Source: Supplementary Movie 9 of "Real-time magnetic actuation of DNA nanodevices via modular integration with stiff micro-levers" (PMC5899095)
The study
The authors build nanoscale devices from folded DNA (DNA origami), join them to stiff micrometre-long DNA lever arms carrying a magnetic bead, and test how they respond to external magnetic fields. There are no cells; everything is purified and held in a flow channel on a glass coverslip.

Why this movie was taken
It is one of two example movies of the hinge device. The hinge is two stiff arms of about 30 nm joined along one edge by flexible single-stranded DNA; each is extended by a lever arm, typically 1–5 µm long. The bottom arm is fixed to the coverslip by biotin-streptavidin; the top arm is not fixed and has a 1 µm superparamagnetic bead at its end. An in-plane field of 40 Oe was rotated manually. TIRF fluorescence, single panel, shown in green; the hinge design carries Alexa 488 sites for visualization. What makes the bead visible is not stated. Scale bar 1 µm. Frame interval and duration are not stated, and many frames in the file are repeats.

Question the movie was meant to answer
How, if at all, do the bead and the two arms move relative to each other while the field direction is changed by hand?

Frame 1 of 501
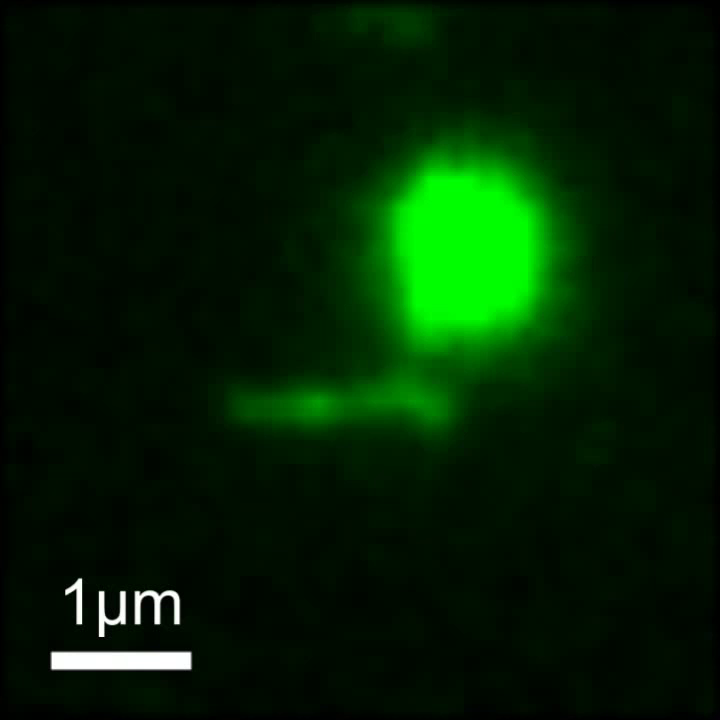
The system is a purified DNA hinge, a magnetically driven joint with no cells or motor proteins. Two stiff origami arms of about 30 nm meet along one edge, where flexible single-stranded DNA lets them swing at little elastic cost. Each arm is extended by a micrometre-scale lever, the bottom one held to the coverslip by biotin-streptavidin and the top one free, with the superparamagnetic bead at its end. When the in-plane field turns, the bead's magnetic moment should tend to follow it. If bead and lever are stiffly coupled, that torque should swing the top arm about the vertex against drag and thermal agitation. The experiment asks whether the hinge angle follows the hand-turned field, and over what range.

At the start, the bead sits just over a micrometre, centre to axis, from a thin, nearly straight filament about 1.6 µm long, beside one of its ends. This filament is probably the surface-bound bottom arm, since it is sharp in TIRF. Only a faint haze bridges the gap to the bead, so the top arm is not clearly resolved; it may be tilted out of the evanescent field or lost in the bead's saturated glare. If the vertex lies near that end, the hinge is open at a wide angle, but one frame cannot show the field direction or any motion.

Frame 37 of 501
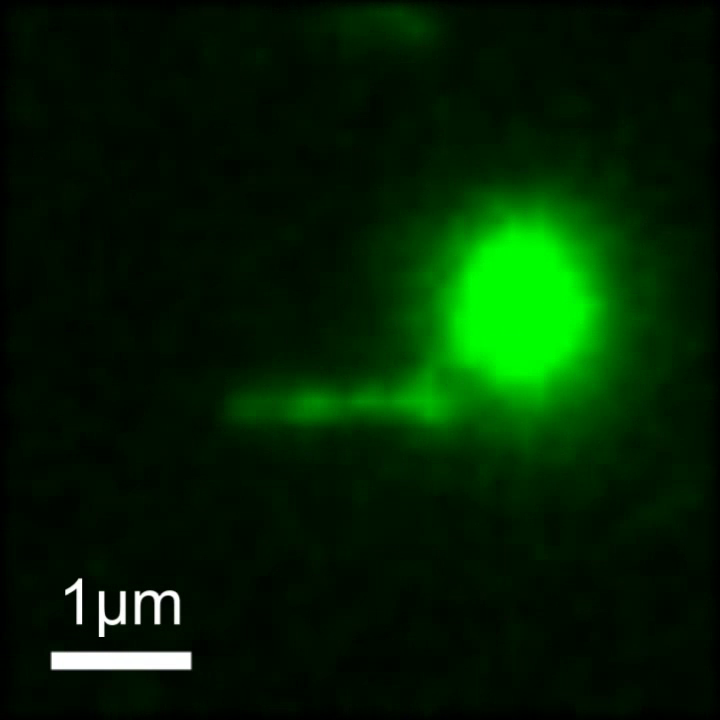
The hinge now opens: its free top arm swings while its bottom arm stays put. For most of the interval the bead only wavers around its starting position, probably through thermal motion of the compliant joint. Near the end it moves about 0.6 µm within a few recorded frames, toward the extension of the bottom arm's axis, and the angle between the arms widens by roughly 30°, to a more obtuse opening.

A faint stub joins bead and filament just short of the filament's tip, and after the swing it still rises from there. The bead's distance from the tip itself shrinks from about 1.1 to 0.9 µm, while its distance from a point inboard of the tip, near the stub, stays close to 1.2 µm. This places the vertex a little inboard of the tip, with a short piece of filament extending beyond it. The unmoved filament fits the surface-bound bottom arm.

The likely cause is a turn of the field pulling the bead and its lever around, but field direction is not shown. The abruptness could reflect a quick hand movement or release from brief sticking to the glass.

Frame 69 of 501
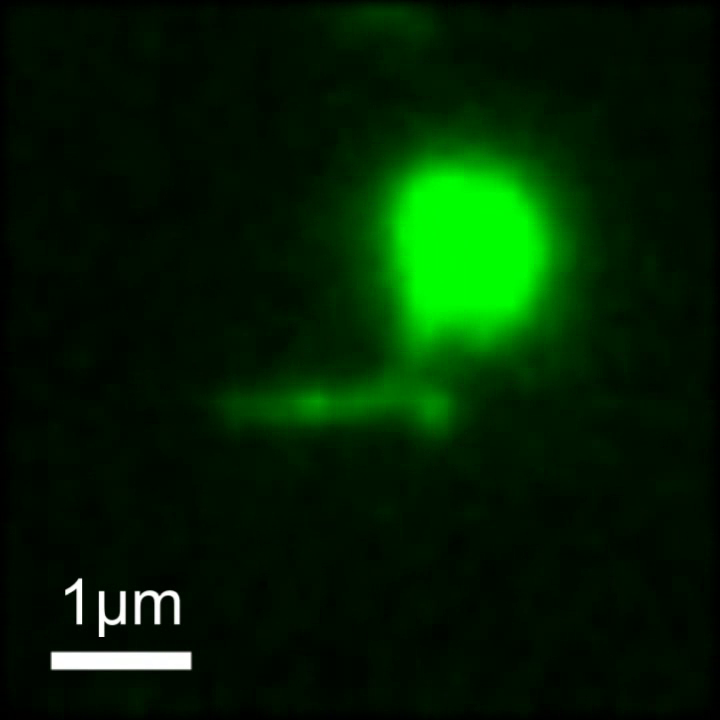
The hinge finishes opening, then reverses, a two-way swing by the free arm. The bead first moves down to the extension of the bottom arm's axis, bringing the arms essentially straight, and lingers there for a few recorded frames. It then swings back, fastest in the middle of the return, past its frame 37 position to almost exactly the opening it began with. The bottom arm does not move.

The bead's tapered side blurs on the way out, but it points along the arms' common line near straight and toward the joint on the return, so bead and lever probably turn as one body, as stiff coupling requires. The connecting haze meets the filament inboard of its tip, and the bead's path fits an arc around that point.

A smooth reversal fits a field turned back by hand and makes release from sticking, considered earlier, a less likely cause. Turning around near straight could mark a mechanical limit or just the operator's choice; field direction is not shown.

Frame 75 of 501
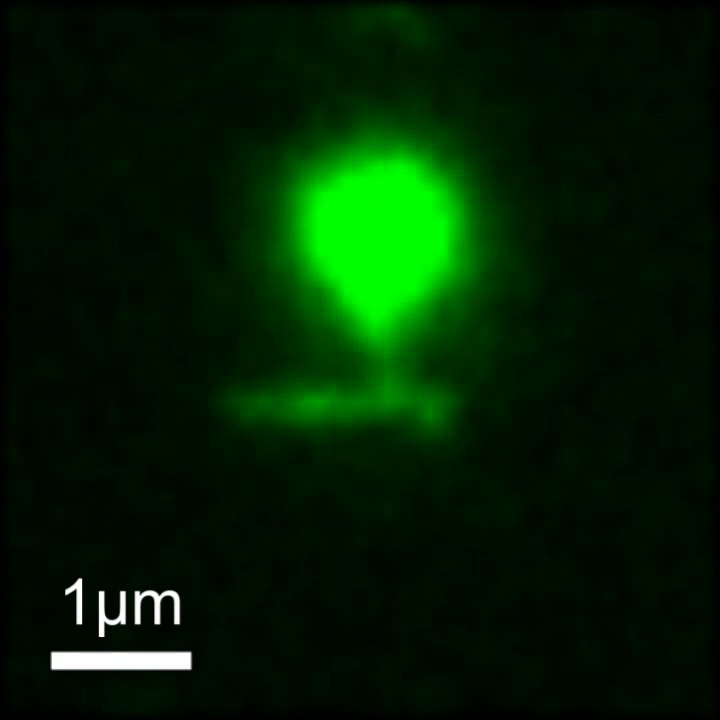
The hinge keeps closing: the free arm swings past its starting opening to roughly a right angle with the bottom arm, its smallest angle so far. The bead moves about 0.65 µm toward the bottom arm's side, closing the angle by some 30° in two similar jumps. The pauses between them are repeated images, so they do not show the hinge catching.

The bead stays about 1.2 µm from the joint, and its tapered side turns to keep pointing there, supporting stiff coupling of bead and lever. A thin neck, probably part of the top lever, now links the taper to the filament and meets it about 0.4 µm inboard of the tip. The short piece beyond does not turn with the bead, so it is probably surface-bound and not a rigid tail of the top arm.

Continued closing fits the hand-turned field still dragging the bead, though the field direction is not shown.

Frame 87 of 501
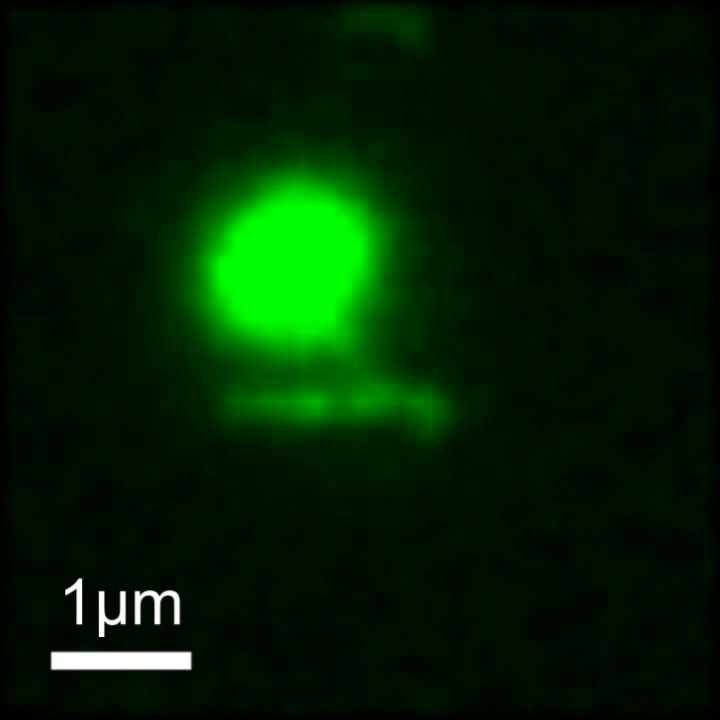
The hinge closes past a right angle for the first time, to an acute opening of about 55°, as the free arm folds over the side of the bottom arm. The bead wavers only slightly at first, then swings about 0.7 µm within the last few recorded frames, closing the angle by roughly 30°. It stays about 1.2 µm from the joint, so this is still rotation about the same vertex rather than sliding or stretching. The bead's taper and the thin neck tilt together to keep pointing at the joint, again supporting stiff coupling of bead and lever.

The bottom arm and the short piece beyond the joint do not move, so the torque is taken up in the flexible DNA joint rather than breaking the surface attachment. The hinge has now swept some 120° from near straight. The late burst probably reflects another hand turn of the field, although a briefly held arm letting go would look similar; field direction is not shown.

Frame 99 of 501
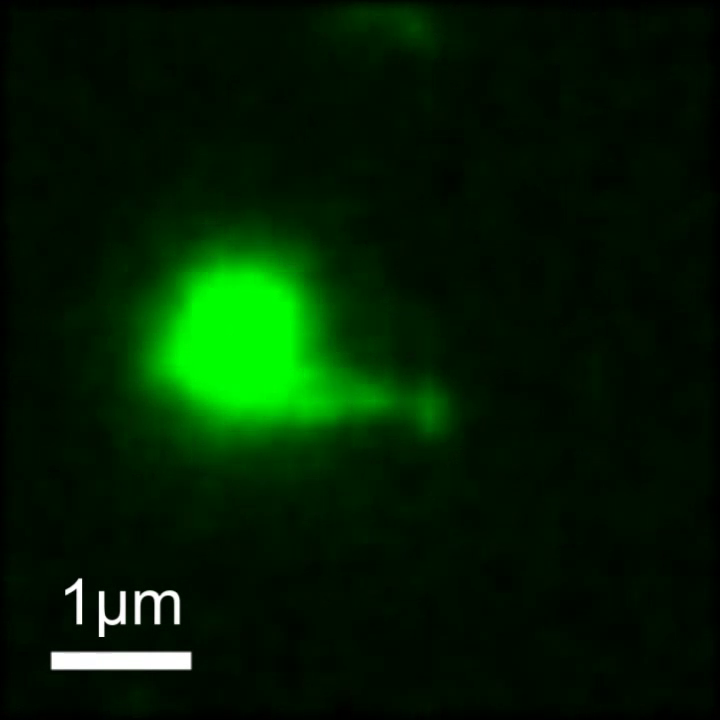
The hinge folds further, and the free arm now lies nearly alongside the bottom arm, at roughly 20°, its tightest closure so far. The bead swings about 0.65 µm toward the bottom arm in two main advances with little movement between, the second larger, then barely moves. It stays about 1.15-1.2 µm from the joint, so this remains rotation about the same vertex. Midway, the neck and bottom arm briefly appear as two strands converging near the joint, probably the two levers forming a narrow V, which supports the inboard vertex. By the end the strands merge and the bead's glare masks the far half of the bottom arm; the visible piece beyond the joint stays in place.

The joint has now swept about 160° from near straight, probably still dragged by the field, whose direction is not shown. The bead's centre lies about 0.4 µm from the bottom arm's axis, less than its radius, so in projection it already overhangs that arm. Its rounded underside would probably still clear an arm only tens of nanometres thick, so the final slowing more likely reflects a paused hand than contact.

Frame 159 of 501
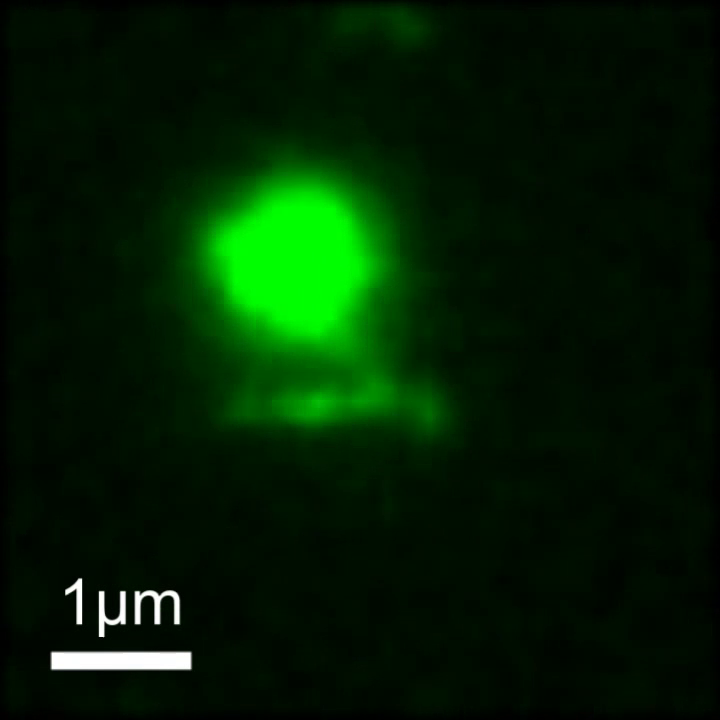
The hinge reaches its tightest fold, then reverses and reopens to about 55°, close to its frame 87 opening. Early on, the free arm tightens by several degrees to roughly 10° from the bottom arm, then wavers at about 15-20° and creeps toward 25°. Reopening then begins in earnest: the arm makes its largest advance, about 15°, in a single recorded step, and afterwards opens in smaller steps of a few degrees. The bead keeps about the same distance from the joint, and the faint neck again slants back to it, so this is still rotation about one vertex.

At the tightest point, the bead's centre comes within about 0.25 µm of the bottom arm's axis, so the slowing at frame 99 was not a hard stop; the bead's rounded underside can probably overhang the thin arm. The excursion is little larger than the arm's usual jitter, so thermal motion explains it about as well as a small field adjustment.

As the bead swings clear, the bottom arm reappears at its original length and position, so folding neither dislodged it nor trapped the free arm. Reopening fits the field being turned back, though its direction is not shown.

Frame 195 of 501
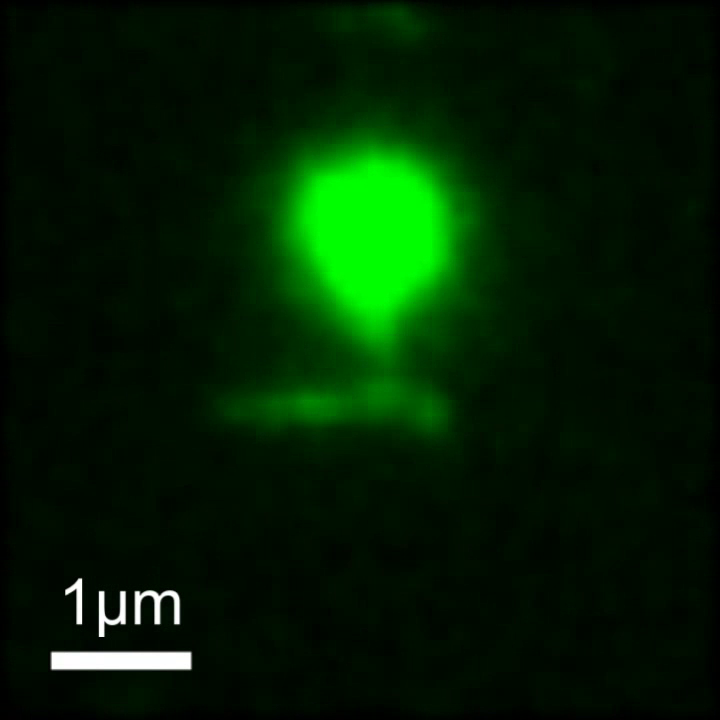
The hinge keeps reopening, and the free arm swings from about 55° back to nearly a right angle with the bottom arm, close to its frame 75 opening. The arm first wavers slightly, no more than its usual jitter and probably thermal. It then makes its largest advance, about 7°, and goes on opening in smaller, uneven steps, carrying the bead about 0.6 µm away from the bottom arm's side.

The bead stays about 1.2 µm from the joint, and its taper and the re-emerging neck turn upright together, still meeting the filament at the same inboard point. The joint therefore retraces its closing path about the same vertex, with no sign that tight folding tore it or bent the lever permanently.

The bottom arm and the short piece beyond the joint hold their positions. Opening spread over several steps is more easily explained by a field being turned back gradually than by one sudden release from the glass, though field direction is not shown.

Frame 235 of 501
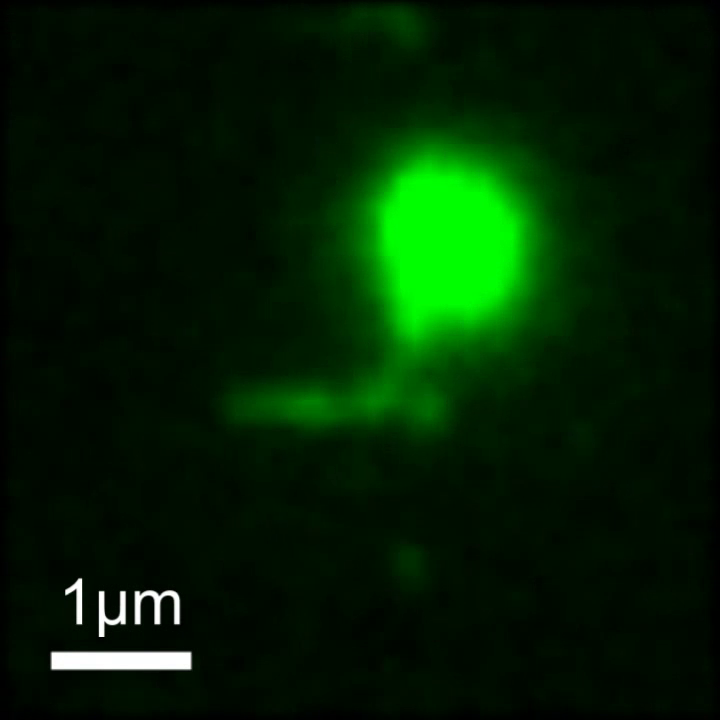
The hinge carries its reopening past a right angle, from about 85° to roughly 110°, which brings it back close to the opening it had at the start. For about the first half of the interval the free arm only wavers around the right angle, by no more than a few degrees, so the torque on it was probably steady while the hand paused. It then opens in a sustained swing of uneven steps, advances of several degrees alternating with near-standstills, carrying the bead about 0.55 µm over the joint and toward the side of the short piece beyond it.

The bead stays about 1.2 µm from the joint, and its taper turns with its path, strengthening the case for stiff coupling. The neck now slants the other way but still meets the filament at the same inboard point, and the bottom arm does not move. Crossing the right angle without a jump in either direction suggests no strong preferred angle there, as expected for a flexible single-stranded joint. A further field turn by hand probably drives this, though its direction is not shown.

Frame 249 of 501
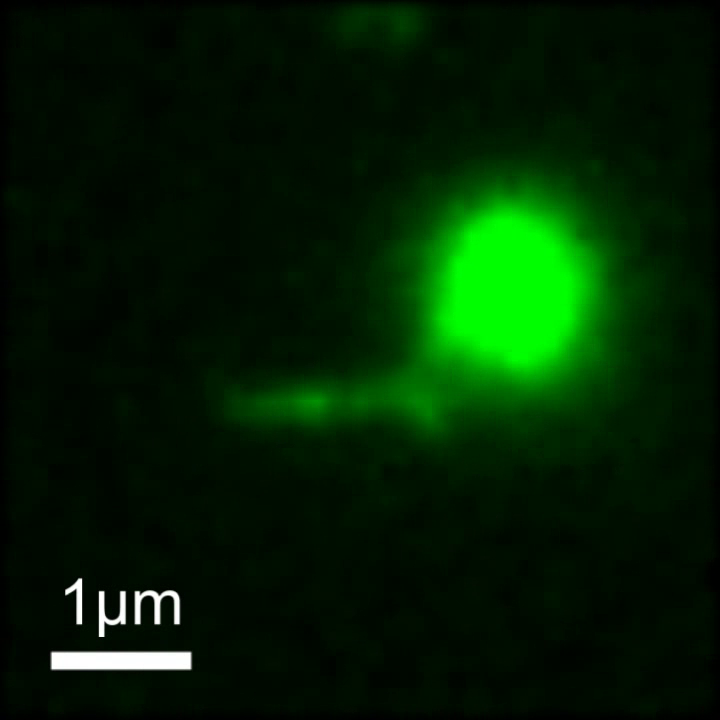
The hinge opens further, from about 110° to roughly 140°, taking the free arm past its starting angle and back near the opening of frame 37. The bead travels about 0.55 µm outward and down toward the extension of the bottom arm's axis, in steady small advances of about 5° per recorded frame and then a step about twice as large at the end. Because these advances run in one direction and add up, they fit a sustained torque, probably from the hand still turning the field, better than thermal wavering; field direction is not shown.

The bead stays about 1.2 µm from the joint, so this is still rotation about the same vertex. Its tapered side keeps facing the joint but becomes less distinct, so the evidence for stiff coupling is weaker here; slight tilt of the lever or motion blur could explain this. The bottom arm holds its place, and the hinge reaches this wide angle again after tight folding, which argues against lasting damage to the joint.

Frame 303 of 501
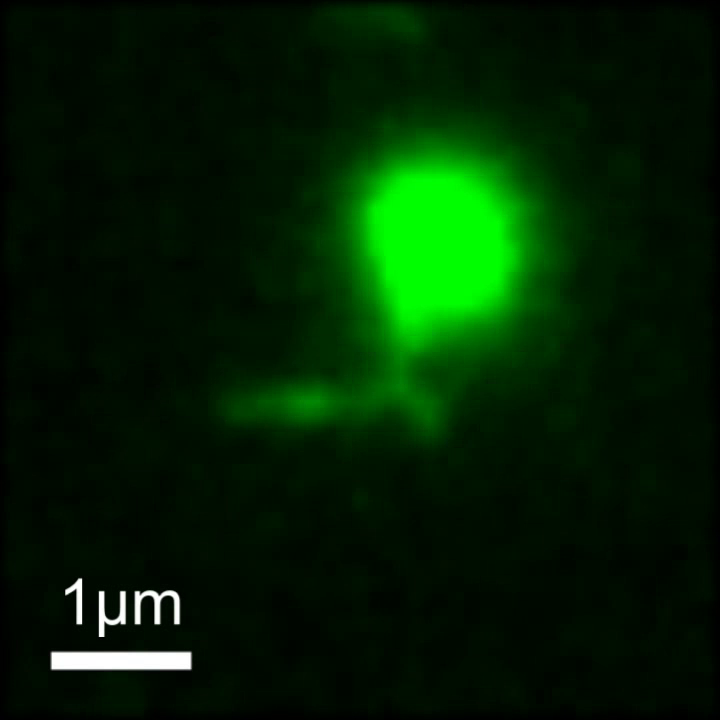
The hinge opens a little further, from about 140° to nearly 150°, stays there for most of the interval, then reverses and closes to roughly 105°. During the hold the free arm shifts by only a few degrees, within its usual jitter, so the torque on it was probably balanced and steady. The return starts with a small swing and speeds up at the end, when the bead moves about 0.5 µm back up over the joint.

This reversal comes well short of the near-straight opening around frame 69. The hinge can therefore turn back at different angles, which fits a change in the hand-turned field better than a fixed mechanical stop, though field direction is not shown.

The bead's taper sharpens again and points down the neck to the same joint, restoring the evidence for stiff coupling that weakened at frame 249. The short piece beyond the joint, slanted off the bottom arm's axis, keeps its place while the bead swings, so it is not rigidly tied to the top arm.

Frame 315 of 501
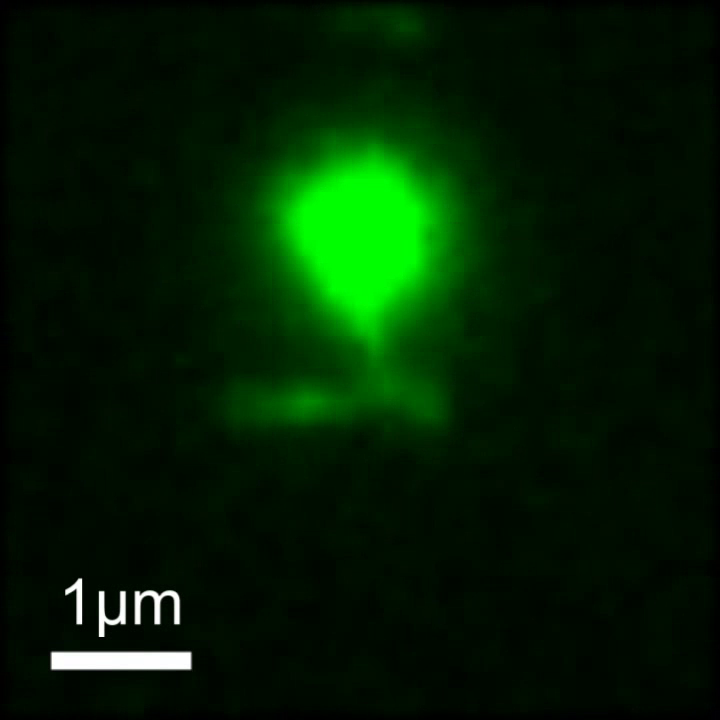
The hinge keeps closing: the free arm swings from about 105° through a right angle to roughly 80°, close to its opening near frame 195. The bead moves about 0.6 µm toward the bottom arm's side in fairly even advances; the halts between them are repeated images. This one-directional swing exceeds the usual jitter and crosses the right angle without catching, so the flexible joint again shows no preferred angle there. It fits a torque still applied by the hand-turned field, though field direction is not shown.

The bead stays about 1.2 µm from the joint, and its taper tilts with the neck, again supporting stiff coupling. The bottom arm's far part holds its place. The short piece beyond the joint looks steep in some images and nearly in line with the bottom arm in the last ones, but this flicker is no larger than its scatter between recorded frames. It therefore gives no good evidence that the piece follows the top arm.

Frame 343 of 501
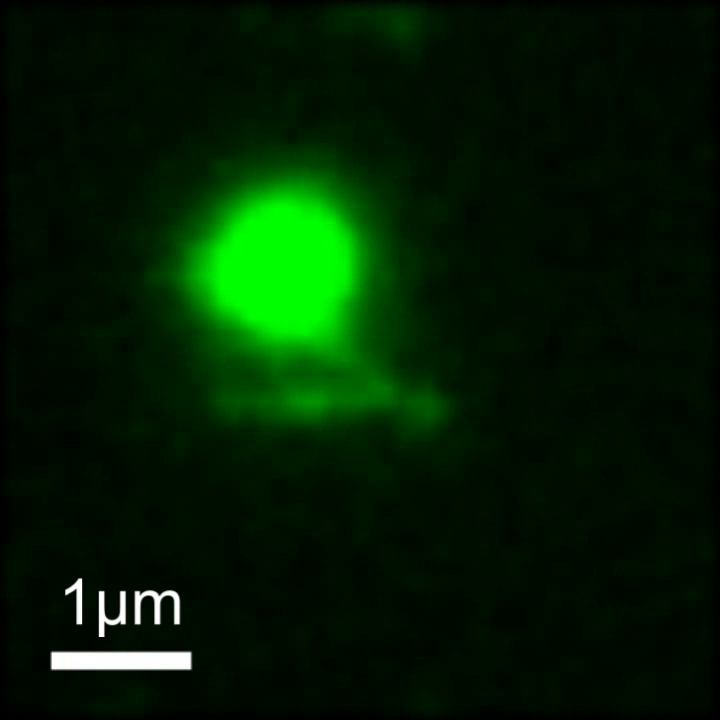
The hinge keeps closing: the free arm swings from about 80° to roughly 50°, essentially the acute opening of frame 87. The bead travels about 0.65 µm toward the bottom arm in uneven steps. It advances at first, then stalls with a slight backward waver that is probably thermal, and makes its largest move at the end. The stall suggests a paused hand rather than a resisting joint, because closing resumes in the same direction, though field direction is not shown.

The bead stays about 1.2 µm from the joint, and its taper turns from nearly upright to a slant along the neck, as stiff coupling requires. The neck and bottom arm now show as two strands converging at the inboard joint, and this second fold about the same vertex shows that the motion is repeatable.

The bottom arm does not move. The short piece beyond the joint keeps its place to within its usual scatter while the top arm turns almost 30°, as expected if it is not part of that arm.

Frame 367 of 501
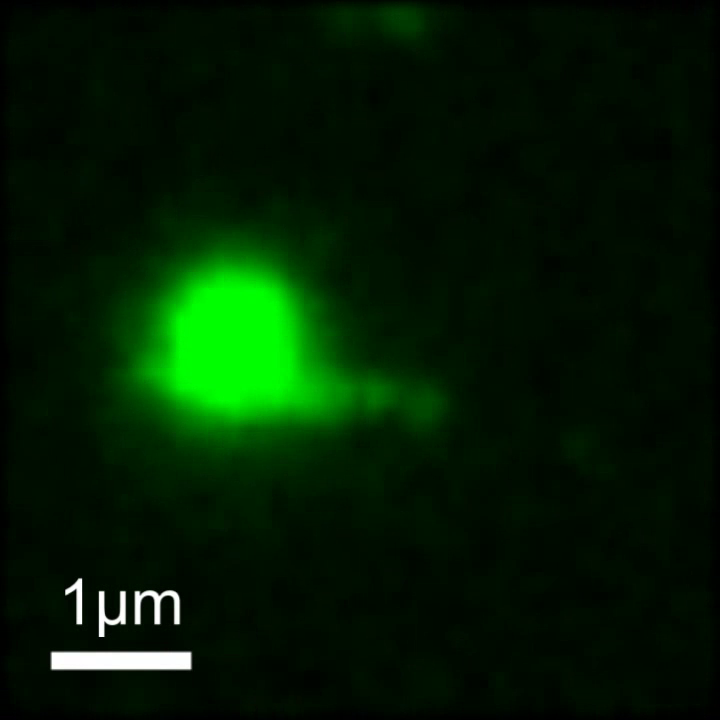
The hinge folds shut a second time: the free arm swings from about 50° to roughly 20° from the bottom arm, about as tight as at frame 99. The bead travels about 0.65 µm, drifting slowly in one direction at first, making its largest advance late, then slowing. It stays about 1.2 µm from the joint, so this is again rotation about the same vertex, probably driven by the hand-turned field, whose direction is not shown.

The slowing comes near the angle where the first fold slowed, with the bead's centre about 0.4 µm from the bottom arm's axis, slightly less than its radius. A soft limit of this joint is possible, but a field stopped at a similar direction would look the same, and the earlier excursion to about 10° rules out a hard stop here.

The two strands merge and the glare hides most of the bottom arm, so the taper is a weak guide to coupling. The short piece beyond the joint barely moves through 30° of closing, further evidence against a rigid link to the top arm.

